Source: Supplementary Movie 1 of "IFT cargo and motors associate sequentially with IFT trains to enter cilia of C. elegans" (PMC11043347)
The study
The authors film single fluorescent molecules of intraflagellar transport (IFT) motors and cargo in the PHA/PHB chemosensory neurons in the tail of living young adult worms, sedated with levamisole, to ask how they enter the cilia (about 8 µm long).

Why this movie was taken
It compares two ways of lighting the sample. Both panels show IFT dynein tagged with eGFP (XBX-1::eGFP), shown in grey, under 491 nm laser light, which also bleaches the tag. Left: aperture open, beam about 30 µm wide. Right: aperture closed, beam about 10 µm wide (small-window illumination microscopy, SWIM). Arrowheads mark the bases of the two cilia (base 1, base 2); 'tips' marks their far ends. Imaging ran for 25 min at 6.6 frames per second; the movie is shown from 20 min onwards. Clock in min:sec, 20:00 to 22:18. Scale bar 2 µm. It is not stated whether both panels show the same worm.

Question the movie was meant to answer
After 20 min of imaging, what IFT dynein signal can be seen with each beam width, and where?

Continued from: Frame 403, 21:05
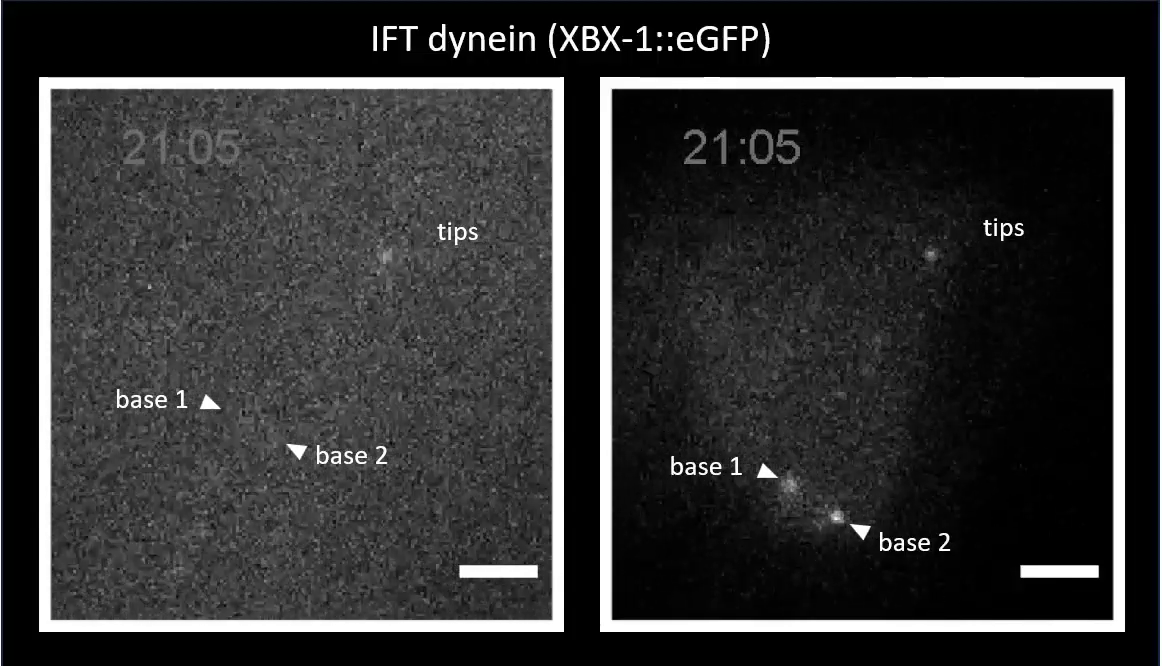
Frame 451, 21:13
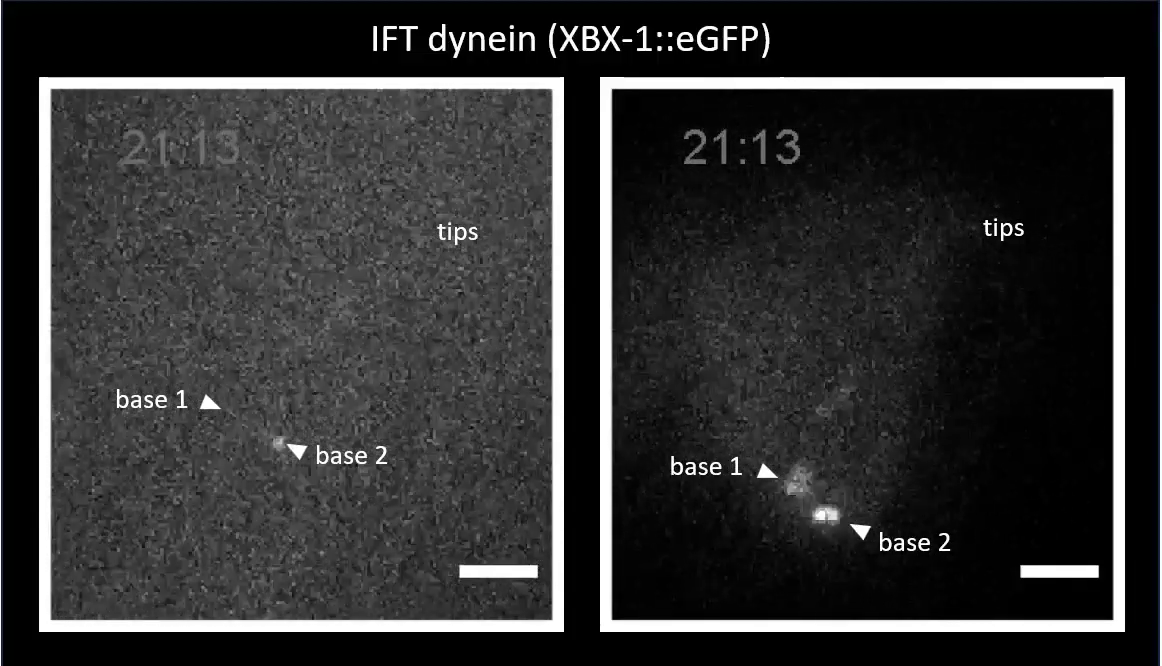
With the narrow beam, base 2 completes another cycle of loading, dispatch and refilling. Labelled dynein brightens in place until 21:06, then moves tipward at about 0.4 µm/s, rising to roughly 0.6 µm/s by 21:09, the slow start expected of kinesin-II. It leaves base 2 nearly dark, so departure explains most of this loss, and can be followed faintly to over 3 µm by 21:11. Label reappears at base 2 by 21:10 and is bright and elongated by 21:13, suggesting several motors or neighbouring groups, consistent with dendritic resupply. Base 1 also refills. At the tips, the earlier arrival barely moves until 21:07, then moves baseward about 1.5 µm by 21:08 at roughly 1 µm/s before fading, a probable dynein-driven return.

With the wide beam, labelled dynein appears to arrive from the dendrite and dock. Diffuse label lies about 2 µm to the dendrite side of the bases at 21:06, shifts closer by 21:08, is beside base 2 at 21:09, and at 21:10 becomes a compact spot there that dims, brightens and barely moves to 21:13. This fits diffusive arrival followed by capture at the base; in other work IFT dynein diffuses along these dendrites (PMC11970479). Blurring while mobile and sharpening when held would explain the change in appearance.

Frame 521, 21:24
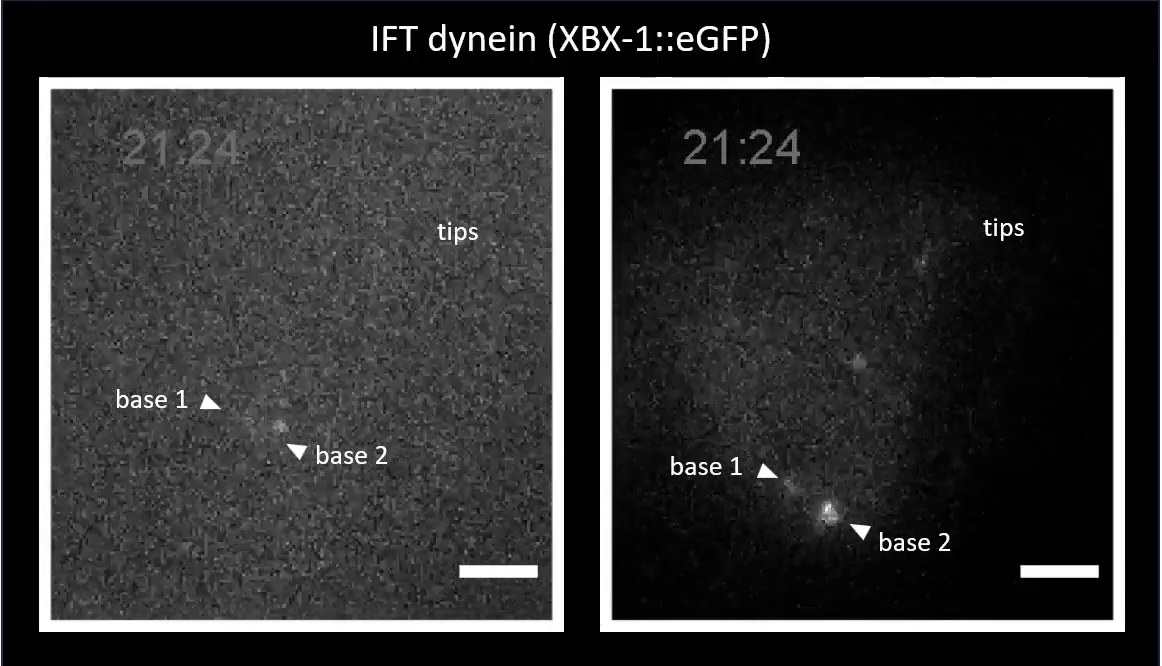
With the wide beam, labelled dynein returns from the distal cilium to base 2. A faint spot moves outward to about 5 µm by 21:15; after a gap, dynein there turns baseward at about 21:19, covers nearly 4 µm at about 1 µm/s, and slows to roughly 0.5 µm/s over the last micrometre. The clear spot just beyond base 2 at 21:24 is this returning motor. Separately, label still arrives on the dendrite side: a spot about 2 µm from base 2 at 21:17 is followed by diffuse label nearer base 1 by 21:19, then between the bases, consistent with diffusion from the dendrite.

With the narrow beam, traffic runs both ways. A group leaves base 1 at about 21:13 and advances some 2 µm by 21:16, at about 0.6-0.7 µm/s. At the tips, label seen at 21:15 moves back about 2 µm within two seconds, roughly 1.1 µm/s, a clear dynein-driven return. Base 2 stays stocked for the whole interval and brightens by 21:21, whereas base 1 dwindles. The signals lying mid-cilium and near the tips at 21:24 have both been moving outward at about 0.8-0.9 µm/s for two seconds or more.

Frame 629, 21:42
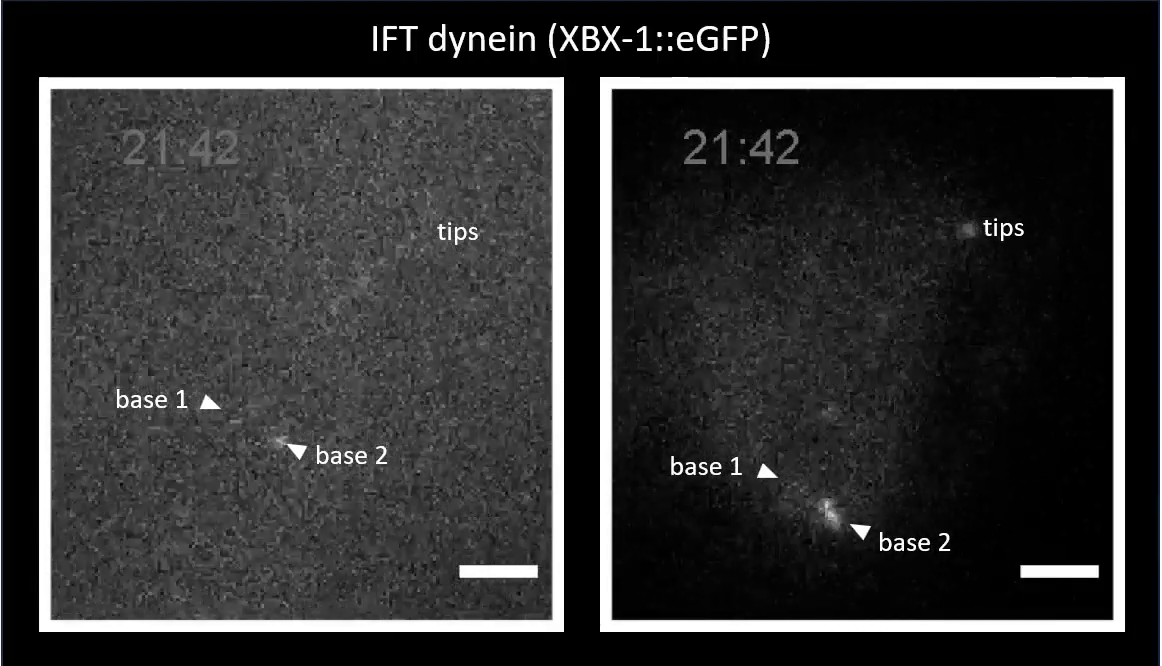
With the narrow beam, IFT dynein continues to enter the cilia while base 2 stays stocked. The two distal signals seen at 21:24 both keep moving tipward, the inner one to about 5.2 µm by 21:27 at about 0.5 µm/s; label near the tips may then edge back, and both are gone by 21:30.

Base 1 refills strongly by 21:33, then sends out a faint group that reaches about 2.3 µm by 21:36 and 5 µm by 21:39, quickening from roughly 0.7 to near 1 µm/s, before stalling. Ahead of it, a brighter spot appears about 4.5 µm out at 21:36, its start unseen, runs outward at about 1 µm/s until 21:39, and slows to a halt at the tips by 21:41. Near base 2, label moves about 1 µm out by 21:38 but comes back into the base by 21:40, a start that does not commit. Base 2 is then bright and elongated, suggesting several dynein groups queued there.

With the wide beam, delivery remains sparse but real. The motor that returned at 21:24 stays at base 2 until 21:29. A faint spot travels from about 1 µm at 21:34 to 4-5 µm by 21:40, near 0.7 µm/s, and from 21:40 a compact spot holds at base 2.

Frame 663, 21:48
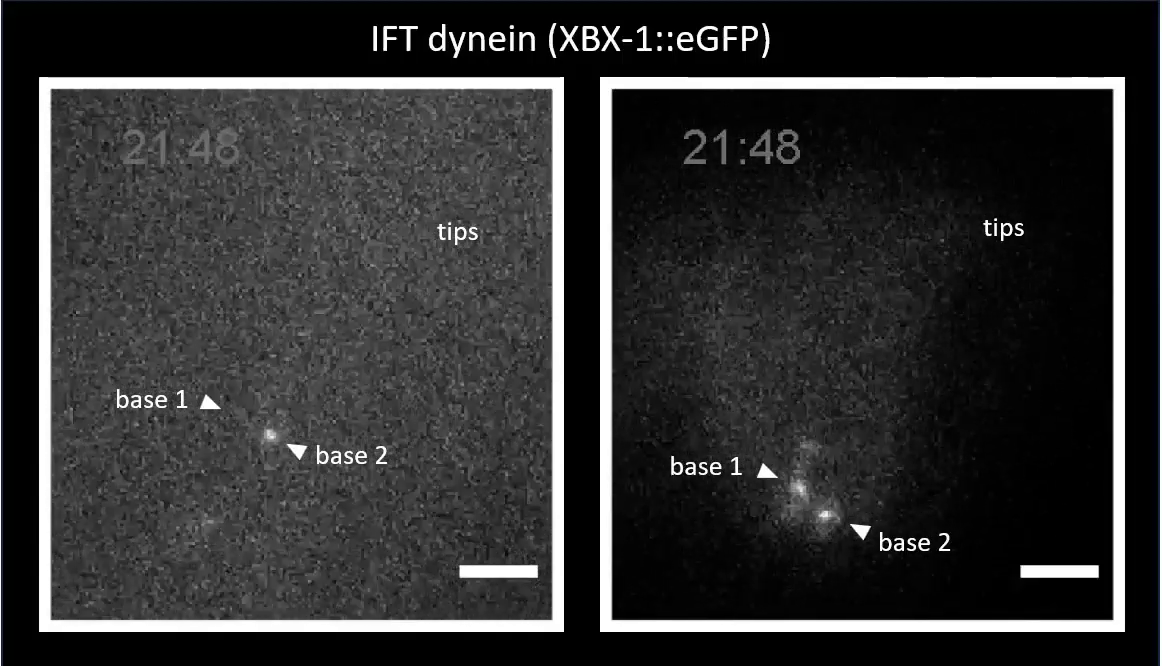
With the narrow beam, IFT dynein makes a complete return from the tips. Label halted at the tips until 21:42 then moves steadily baseward, about 3.5 µm by 21:45 at roughly 1.2 µm/s, and can be followed to within about 1 µm of base 1 by 21:47. The earlier slowing was therefore the approach to a turnaround, after which active dynein drives the motor home.

Base 1 meanwhile refills, first diffusely, then as a compact spot by 21:45. From about 21:46, weaker label edges tipward from it at about 0.3 µm/s, possibly a slow departure on kinesin-II, but the returning dynein reaches the same place at 21:47, so the label just beyond base 1 could be either. Base 2 stays stocked.

With the wide beam, the compact spot already held at base 2 dims and blurs at 21:43-21:44, sharpens again and is bright by 21:47 without moving, as if docked throughout or replaced by a new arrival. Another labelled dynein returns: it runs from about 4.3 µm at 21:44 to about 1 µm from the base by 21:47, near 1 µm/s. Label also recurs on the dendrite side, so the bases receive dynein from both directions.

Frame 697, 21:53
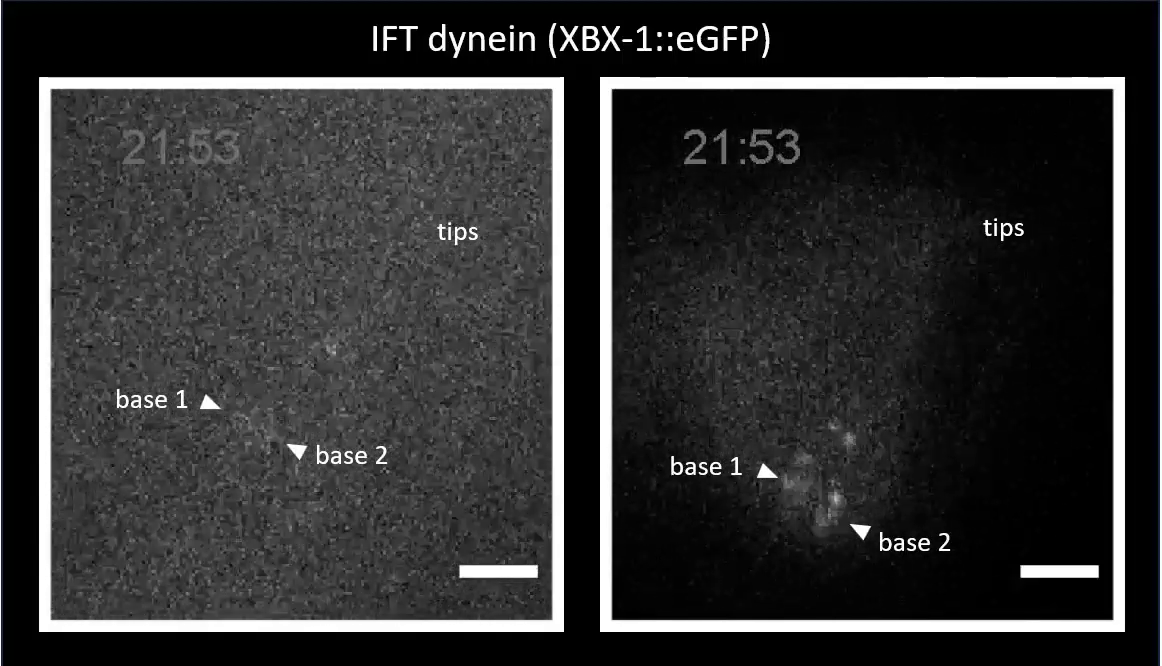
IFT dynein now leaves base 2 on outward trains under both illuminations. With the wide beam, the labelled dynein that looked docked at 21:48 barely shifts for a second, then can be followed about 2.7 µm tipward by 21:53. It averages about 0.4 µm/s until 21:51 and then 0.8-0.9 µm/s, consistent with boarding a train driven first by kinesin-II, with OSM-3 adding speed farther out. Faint label remains around the bases.

With the narrow beam, the base 2 cluster splits by 21:51. One group stays behind while the other moves about 1.4 µm farther by 21:53, at roughly 0.5 µm/s. A fainter spot appears alongside it by 21:52 and advances too, possibly from base 1. At base 2 the remaining dynein edges tipward, with label behind it, suggesting another departure from a restocked pool.

Base 1 dims and spreads. The label just beyond it falls back toward the base after 21:48, as a returning motor would, and only from about 21:52 does fresh label begin to edge outward from base 1.

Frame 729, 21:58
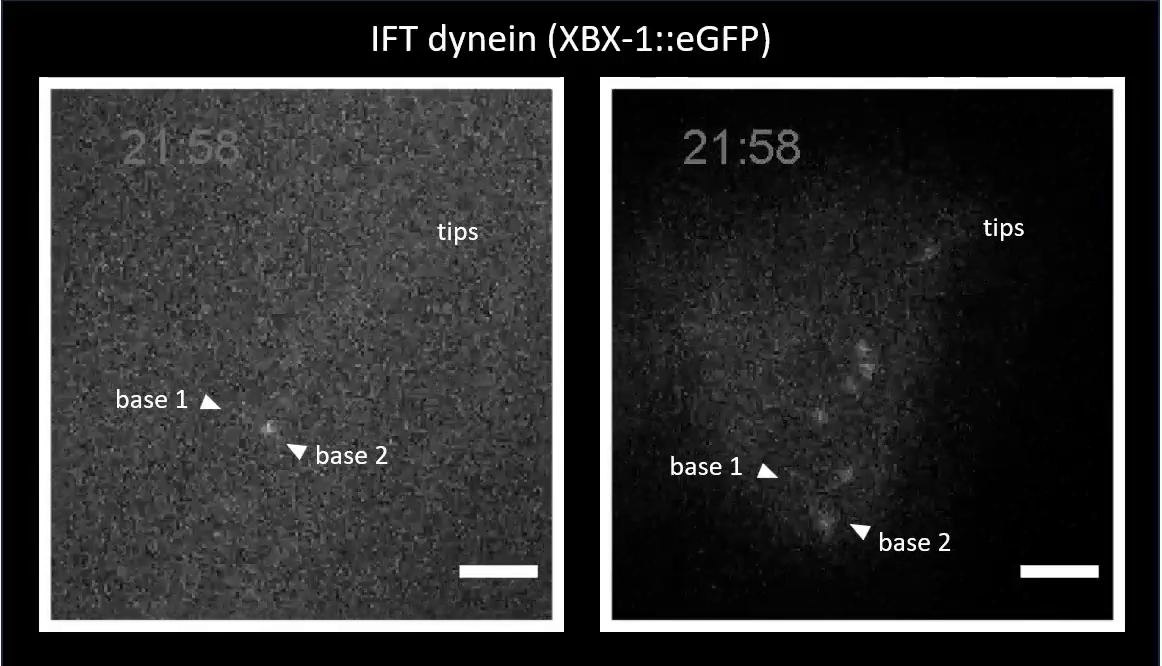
With the narrow beam, both bases now send IFT dynein out in a staggered convoy, so several trains carry label at once. The group that left base 2 covers about 5 µm and nears the tips by 21:58, averaging 1 µm/s, consistent with OSM-3 drive. The next group from base 2 follows at roughly 0.7 µm/s. The label edging out from base 1 at 21:53 advances about 3 µm at a mean 0.6 µm/s after a slow start, and a second group leaves base 1 at about 21:55.

Base 1 brightens sharply by 21:55, then is nearly dark by 21:58 as that second group moves tipward of it, part departure, part bleaching. Base 2 sends a third, fainter group out by 21:57; it shrinks but stays stocked.

With the wide beam, the outbound dynein separates into two spots near 4 µm at about 21:54. One continues to about 4.7 µm by 21:55 and is lost. The other runs back to about 1.3 µm by 21:57 at over 1 µm/s: one motor probably left an outward train, or met a returning one there, since in other work dynein can turn anywhere along the cilium (PMC5331336). Base 2 regains compact label at 21:57, while the returning motor is still over a micrometre away, so this label came from elsewhere, most likely the dendrite.

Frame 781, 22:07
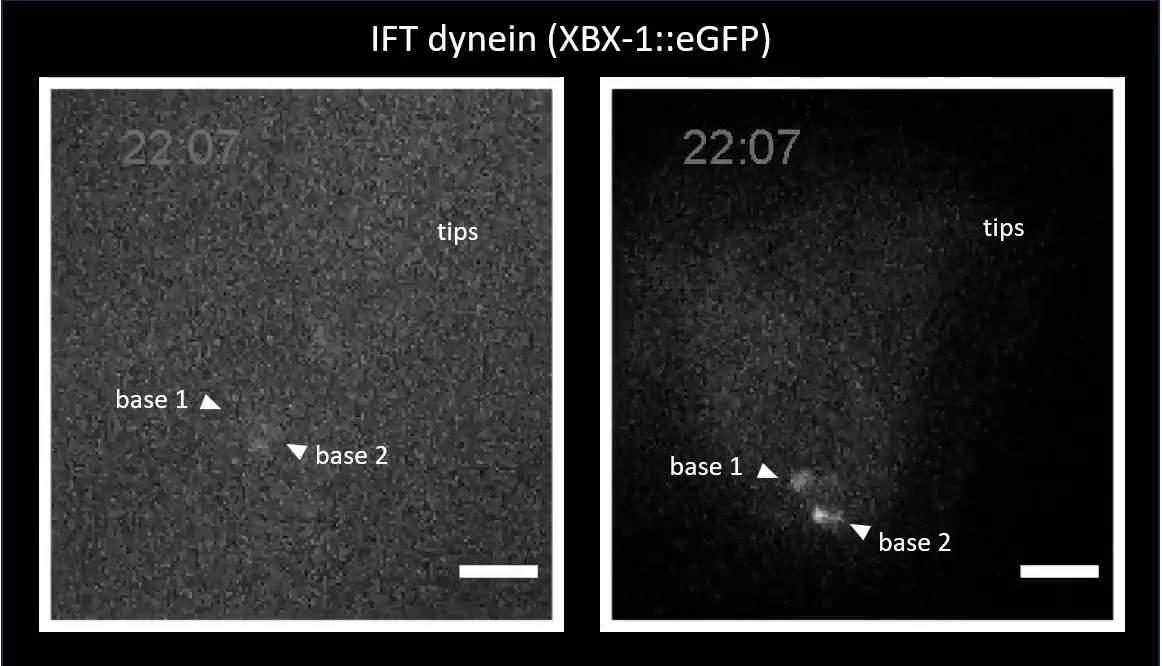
With the narrow beam, the outgoing convoy runs out and IFT dynein builds up again at both bases. The leading labelled dynein stays nearly still at the tips until 22:00, then moves baseward by about 1 µm within a second, until its path crosses outgoing label and its identity blurs. The mid-cilium group advances about 1.1 µm by 22:00, near 0.7 µm/s. The last base 1 group advances to about 4.5 µm by 22:01, and label then stalls near 4.7 µm for about three seconds before fading, a pause or a balance of motors that this view cannot resolve. By 22:07 the cilia look nearly empty while both bases brighten, especially base 2, consistent with dendritic resupply outpacing dispatch for now.

With the wide beam, outgoing and returning dynein cross just beyond base 2. The returning motor slows as it nears the base and is about 0.4 µm away by 22:00, while the dynein at base 2 leaves slowly, passes it and reaches about 1.7 µm by 22:01. Another spot leaves base 2 at 22:02, still at only about 0.3-0.4 µm/s by 22:04, before sinking toward noise. A separate spot travels outward from about 4.5 to 5.5 µm between 22:00 and 22:03.

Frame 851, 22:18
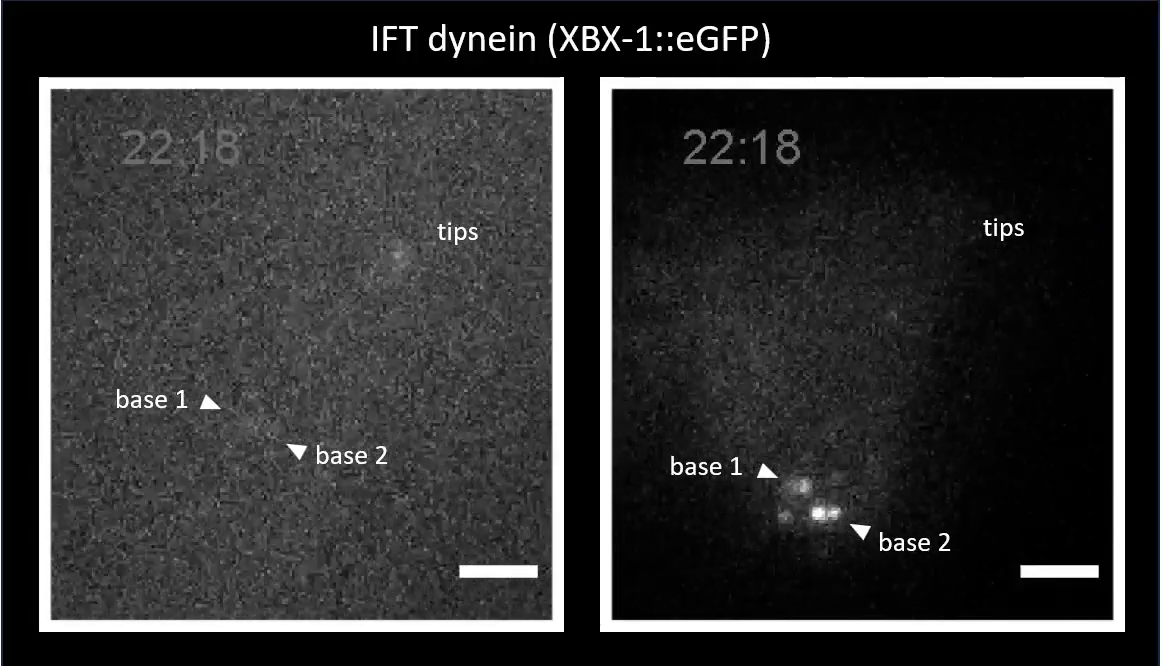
With the narrow beam, IFT dynein leaves base 1 while both bases empty and refill once more, and another motor comes home. Label from base 1 moves about 0.8 µm tipward by 22:09 and another 1.2 µm by 22:11, quickening from roughly 0.5 to 0.7 µm/s. Label at the tips from 22:11 turns back at about 22:12 and can be followed to 4.6 µm by 22:14, 3.5 µm by 22:16 and nearly 2 µm by 22:17, averaging about 1.1 µm/s, a dynein-driven return. Both bases are dim at 22:12-22:13, but base 2's loss has no traceable departure, so bleaching or blinking may contribute. A further group edges out of base 1 from about 22:14. By 22:18 base 2 holds two bright groups, with label at base 1 and about 0.9 µm to its dendrite side, again favouring dendritic resupply.

With the wide beam, labelled dynein is almost absent from about 22:09, apart from a spot at base 2 for under a second near 22:14. At 22:17 two spots appear at and just beyond the bases, while a third moves outward from about 5 to 6 µm by 22:18, its start unseen. After more than 22 min, narrow illumination thus sustains a visible basal pool and frequent ciliary traffic, whereas wide illumination leaves only rare visible motors.

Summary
The PHA and PHB cilia depend on IFT, and IFT dynein travels out as a passenger and back as a driver. Bleaching erases the tag, presumably not the motor, so visible dynein after 20 min is mostly recently delivered or spared. With the narrow beam, both bases repeatedly lose and regain label (base 2 dark at 20:32, restocked by 21:05 and 22:18). Much of the loss is departure: dynein waits at a base, starts outward at about 0.4-0.7 µm/s and often approaches 1 µm/s farther out, consistent with the known handover from kinesin-II to OSM-3 (PMC7018031). Several groups travel out together at 21:53-21:58. Returns run at about 0.8-1.2 µm/s (20:43, 21:15, 21:42-21:47, 22:12-22:17). With the wide beam, the same cycle appears one motor at a time: a dynein docks at base 2 at 20:18, leaves at 20:21, reaches the tips at 20:29 and turns back, and others return at 20:37-20:45, 21:19-21:25 and 21:54-22:00. So the transport cycle continues under both beams; what differs is how many motors still fluoresce.

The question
After 20 min, the wide beam leaves occasional dynein spots at the bases, within the cilia or near the tips, with long nearly dark spells (20:00-20:18, 22:09-22:16). The narrow beam leaves a fluctuating pool at both bases and frequent traffic along the cilia. Judged by the same signal-to-noise criterion in every second frame, labelled dynein is detectable at the bases in about 99% of frames with the narrow beam and 34% with the wide beam, and within the cilia in about 96% and 31%. These figures describe visibility, not motor number, because contrast scaling, noise, laser intensity and worm may differ between panels, and the first 20 min are not shown. The movie supports, without proving, that an unlit dendritic reserve supplies the fresh motors. In other work dynein diffuses along these dendrites, needing about 42 min for 50 µm (PMC11970479). Scaled from that, half the narrow beam (5 µm) would take roughly 25 s and half the wide beam (15 µm) roughly 4 min, so more tags would bleach on the way.

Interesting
1. Dynein seems to be captured and released at the base. With the wide beam, diffuse dendritic label becomes a compact spot at base 2 (21:06-21:10), and a compact spot there disperses into the dendrite (20:44-20:45). Some spots wait for several seconds before leaving (20:27-20:34). I am fairly sure of the pauses, less sure that one motor persists. Two-colour imaging with an IFT-B subunit, at higher frame rate, would test whether capture is onto assembling trains.

2. The two bases fill and empty independently: their brightness is essentially uncorrelated, and base 1 is nearly empty at 20:43-20:54 while base 2 is at its brightest. Each neuron may control its own supply, or few labelled motors may simply fluctuate at random. Confidence is good for the independence and low for the cause, since blinking contributes. Labelling one neuron at a time and comparing arrival statistics with immobile eGFP controls would help.

3. Dynein does not always turn at the tip. One motor reverses about 1 µm short of it (20:37), and one spot separates from an outbound one mid-cilium and runs back (21:54-21:57). Other work finds that single IFT dyneins reverse anywhere along the cilium (PMC5331336), perhaps because they leave one train and join another. Returning motors slow within about 1 µm of the base (20:43, 21:23, 21:58), matching the slowing reported in the transition zone. Confidence is moderate, because the overlapping cilia can hide meetings of two motors. Imaging a single cilium alongside labelled OSM-3 would test this.

